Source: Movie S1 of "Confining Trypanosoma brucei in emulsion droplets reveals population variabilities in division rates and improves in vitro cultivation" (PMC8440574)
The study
The authors enclose single bloodstream-form T. b. brucei (strain 427 90-13) in culture-medium drops of 0.2, 0.5 or 2 nL in fluorinated oil with surfactant, keep the drops in a sealed glass chamber, and follow cell survival and division by eye.

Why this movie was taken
It is one of a set filmed at 0, 24 and 48 h of incubation for each drop size. By file order this is the 0.2 nL set at the start of incubation; the drop size fits, but the time point is not printed and is less certain. Single-panel greyscale transmitted-light view, x10 objective, no fluorescent marker. The circles are drops in a monolayer in a chamber about 60 µm deep. Cells were diluted to an average of 0.175 per drop, so many drops should be empty. No treatment. Frame interval and scale bar are not given; the chamber is kept at 37 °C on the microscope.

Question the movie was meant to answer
Which drops contain trypanosomes, how many are in each, and do they move?

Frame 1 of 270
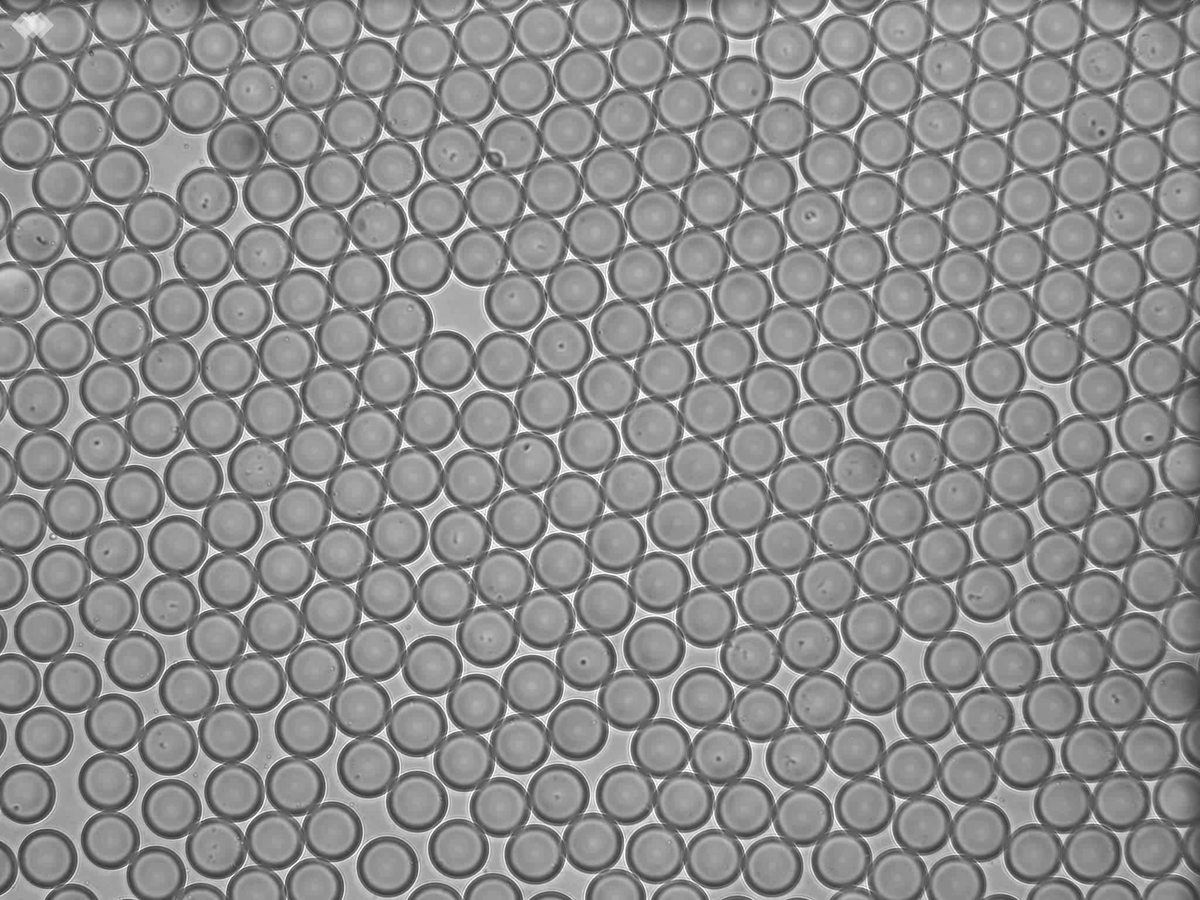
Each aqueous drop is a tiny closed culture, and a minority of them hold bloodstream-form *Trypanosoma brucei*, the extracellular parasite of mammalian blood. From other work, the cell is a slender spindle roughly 20 µm long, with a flagellum attached along its body. Dynein-driven waves, usually starting at the flagellar tip, bend and rotate the cell as it swims. Bloodstream forms live mainly by glycolysis, consuming glucose and excreting mostly pyruvate, so a sealed drop limits both fuel and waste dilution. One cell in 0.2 nL already equals about 5 million per mL, higher than these cells usually reach in bulk culture. The surfactant-coated oil boundary should keep each founder and its daughters together.

This is probably the end of the incubation, about 48 h, and not its start. Two companion films show these same drops: in one, most occupied drops hold a single vigorous cell, and in the other many hold two or three. Here the same drops hold pale paired marks, short curved marks or compact round dots. Most drops look clear, as random loading predicts: at 0.175 cells per drop, about 84% should be empty. Round dots are probably cells that have rounded up, because some of these drops held a moving, elongated cell in a companion film. A still frame cannot show beating, so motility here remains open.

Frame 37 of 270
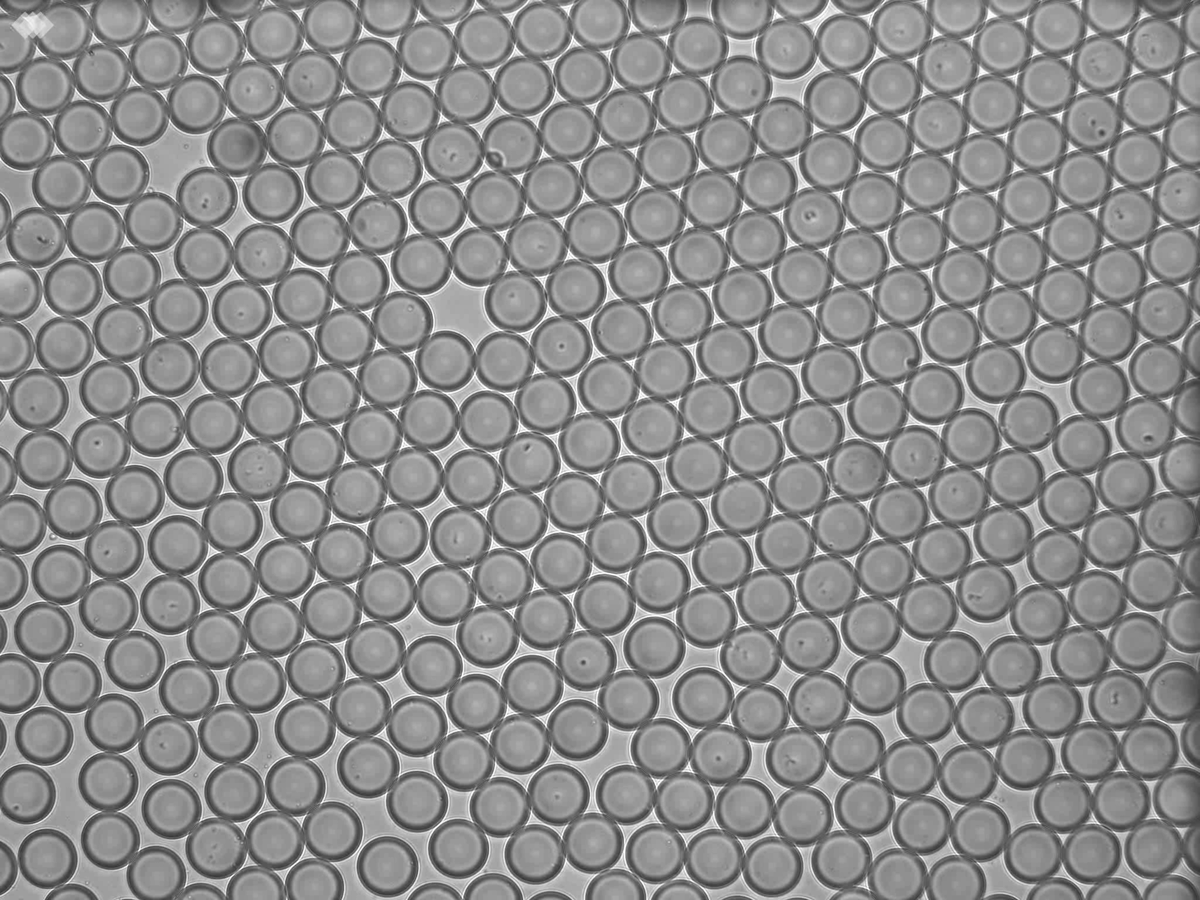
Trypanosomes in at least two drops are bending in place over this interval. In the drop by the left edge, the slanted body flattens, draws out and slants again. In one drop toward the lower right edge of the field, two offset lobes swing into an upright stack. The neighbouring drops do not move and the marks keep their sites, so this fits live cells flexing or rolling under flagellar force, not drift.

Flagellar waves can rotate and bend a cell without carrying it far. In other work, fewer than a third of bloodstream forms swam persistently in standard culture medium, and more did so when viscosity or obstacles resembled those in blood [PMC3499580]. Posture changes smoothly over many frames, so the frames are closely spaced compared with this motion, although the interval itself is unknown. Nearly all other marks, including the round dots, hold still: settled cells, dead cells or debris. No mark visibly crosses into another drop, and I see no division.

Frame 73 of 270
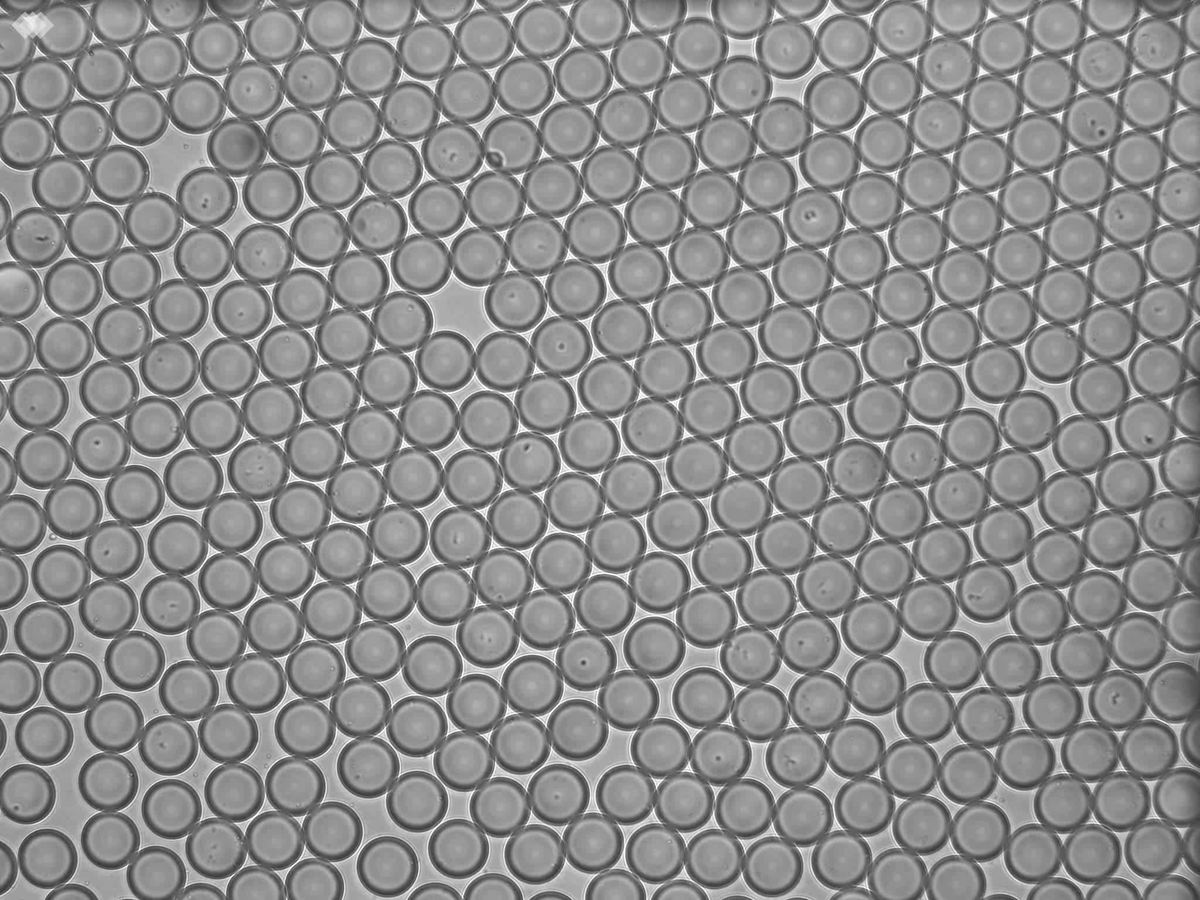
A third drop, near the right edge, now holds a trypanosome that is clearly active: its compact, level body arches and then swings to an oblique angle, in the same part of the drop. The cells in the other two active drops also keep bending. In the lower-right drop the upright stack folds into a hook, and in the left-edge drop the slanted body arches and flattens. All three drops and their neighbours hold still, so flow or drop rotation is an unlikely cause. Brownian motion turns a 20 µm cell slowly and should not bend it much, which favours flagellar bending over passive drift. I cannot tell one folded cell from two in the lower-right drop.

Nearly all other marks, both curved and round, keep their place and outline. A 0.2 nL drop is only about 70 µm across, so a persistently swimming bloodstream form could cross it in seconds, given speeds reported elsewhere. Those cells are therefore tumbling weakly, settled or dead, unless the interval is very short. I see no completed division or escape.

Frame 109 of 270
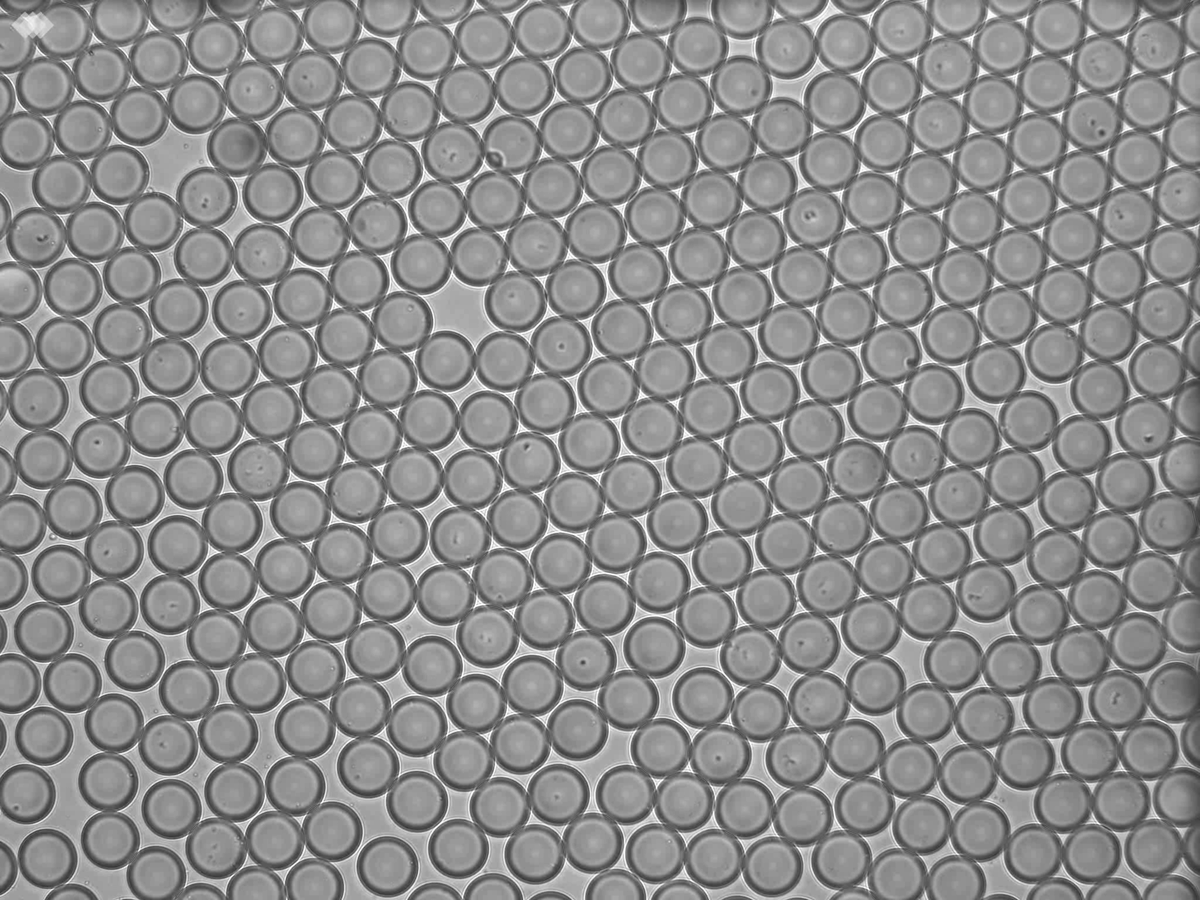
The trypanosomes in the active drops keep bending and turning in place, not swimming across. In the left-edge drop, the flat, lengthwise body shortens and then curls up at one end into a shallow U, as a cell does when its flagellum flexes or rolls it. The hooked mark in the lower-right drop opens into an upright S, and the oblique cell near the right edge thickens and turns back. A small comma near the rim of a central drop also tilts slightly, so it is probably a fourth live cell. None of these moves in a steady direction, as expected from repeated bending and not from growth or the separation of daughters.

Flagellar waves run at about 18 per second in free-swimming bloodstream forms [PMC3499580]. If these frames were taken at ordinary video rate, postures lasting about ten frames would mean slower flexing than a normal beat, but the interval is not given. A cell held loosely against the drop surface, or one that tumbles, could spend this effort without travelling. Most round dots remain unchanged. I see no division or transfer between drops.

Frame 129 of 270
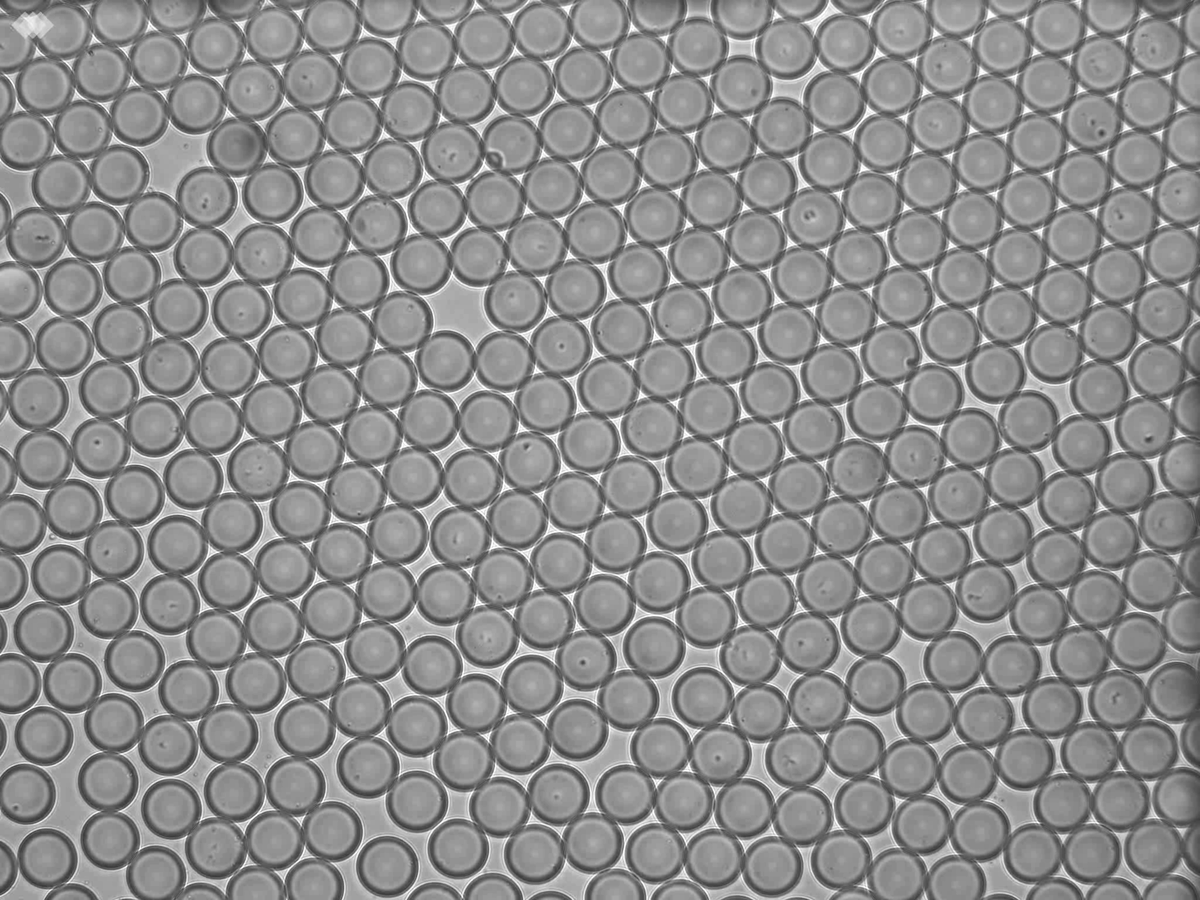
The trypanosome in the drop by the left edge straightens or tips back flat: its curled outline is long and slender again, while the drop itself has not moved. The cell in the lower-right drop bends the other way, from an upright S toward a hook. The microscope focus begins to shift here and softens every drop edge, but it cannot turn or straighten one cell and leave its neighbours unchanged. The left-edge reversal supports a changing posture and argues against a cell rounding up as it dies. The body is caged by a corset of microtubules beneath the membrane, which in other work is stiff but elastic. The cell therefore cannot contract to half its length, but flagellar beating can bend or roll it and the corset can spring back. A second cell lying over the first could produce a similar change, and I cannot exclude that here.

Elsewhere, including the dots and paired marks in the centre-left drops, cells and particles keep their places. Their lack of travel still does not separate settled live cells from dead ones or debris. I see no division, and no cell changes drops.

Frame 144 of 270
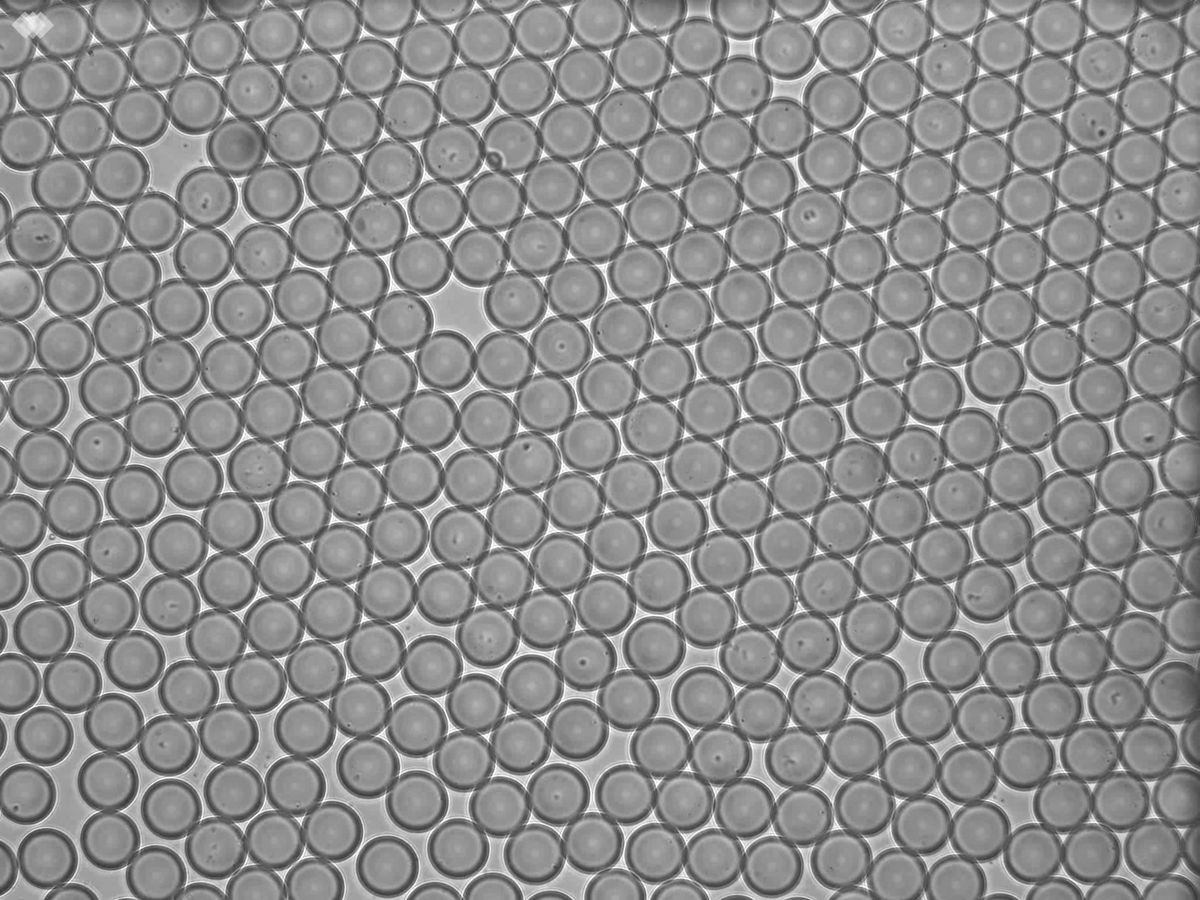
The trypanosome or trypanosomes in the drop by the left edge keep flexing or rolling in place: the flat, slender outline stays at its site while one end lifts, so the body becomes a slanted, two-lobed shape. In the lower-right drop the hook folds tighter, and the compact cell near the right edge draws out at a slant. These three cells change in different ways in the same frames, which flagellar bending explains better than settling, drift or the focus shift that softens the whole field. The lobes are probably parts of one bent body, but two cells lying close together would look similar. They do not move steadily apart, so I do not read this as division.

The compact dots and paired marks in nearby drops only blur, without turning or bending, so the contrast between a few active drops and their quiet neighbours persists. That stillness does not by itself establish death, and I see no transfer between drops.

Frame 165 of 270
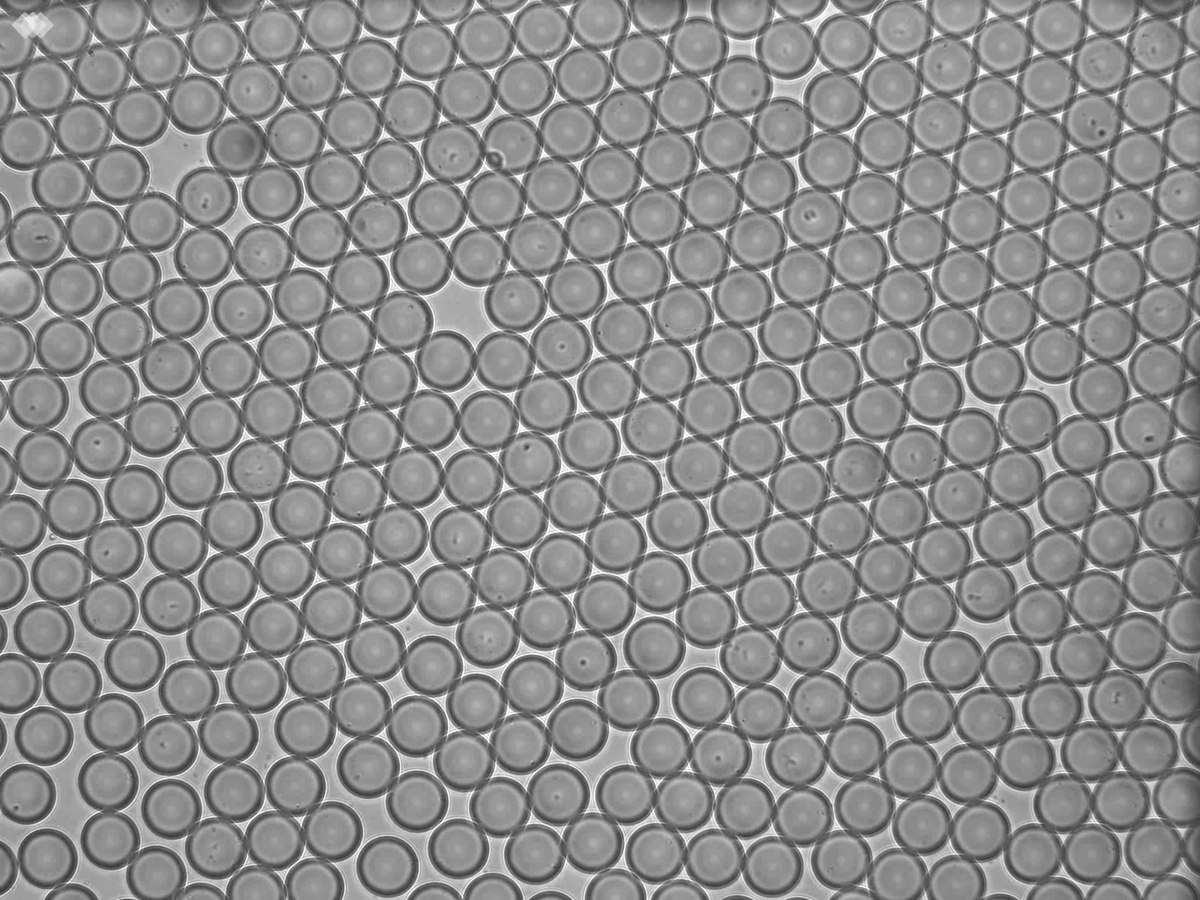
The trypanosome or trypanosomes in the drop by the left edge stay active without travelling: the slanted, two-lobed outline levels out into a slimmer, flatter mark again, in the same part of the drop. The cell in the lower-right drop unfolds from a hook to an upright stack, a posture close to one it held much earlier. Both changes reverse earlier ones, so flagella are probably still bending or rolling these bodies, and nothing suggests daughters pulling apart.

In the central drops, the compact dots and faint marks keep their places, and their outlines change only as much as the shifting focus would produce. A passive particle a few micrometres wide would diffuse only about a micrometre in several seconds, less than this view easily resolves. Their stillness therefore fits debris, dead cells or settled cells over a short interval, but not vigorous swimming. Occupancy appears unchanged, with no visible division or transfer between drops.

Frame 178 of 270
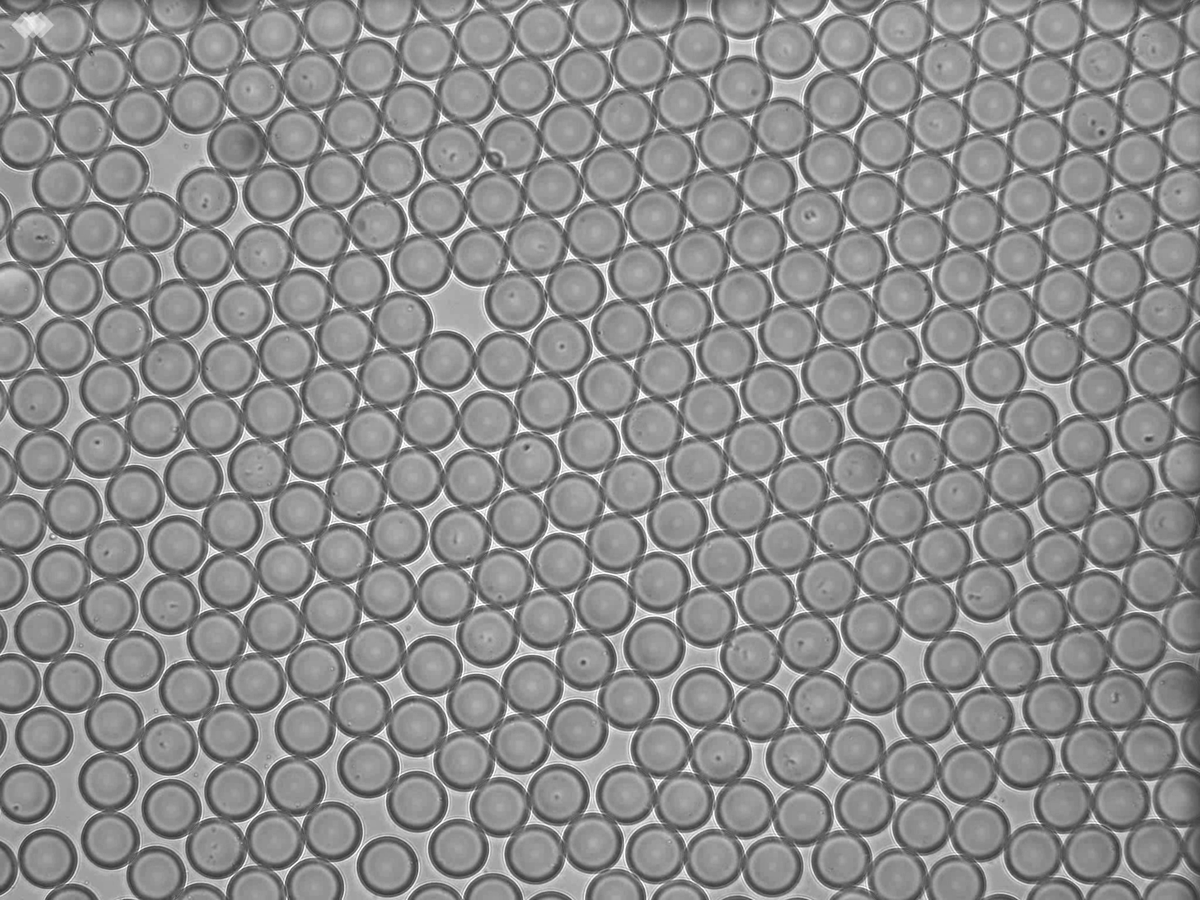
The trypanosomes remain confined, and only a few are active over this interval. In the lower-right drop the upright stack bends into a J, as one end of the body curls, so at least this cell is still flexing. The left-edge cell holds its flat posture with little change. In the drops left of and below the centre, the dark compact dots and the fainter elongated marks hold their position and outline, so I see no swimming there.

The left-edge pause does not cancel the earlier evidence of motility, because posture there has changed in bursts before. Nor does stillness alone show that the quiet marks are dead cells: a weakly beating cell resting against the drop surface could look the same at this magnification. The lack of division says little about growth, since bloodstream forms in rich culture typically take about six hours or more to double, probably far longer than this interval.

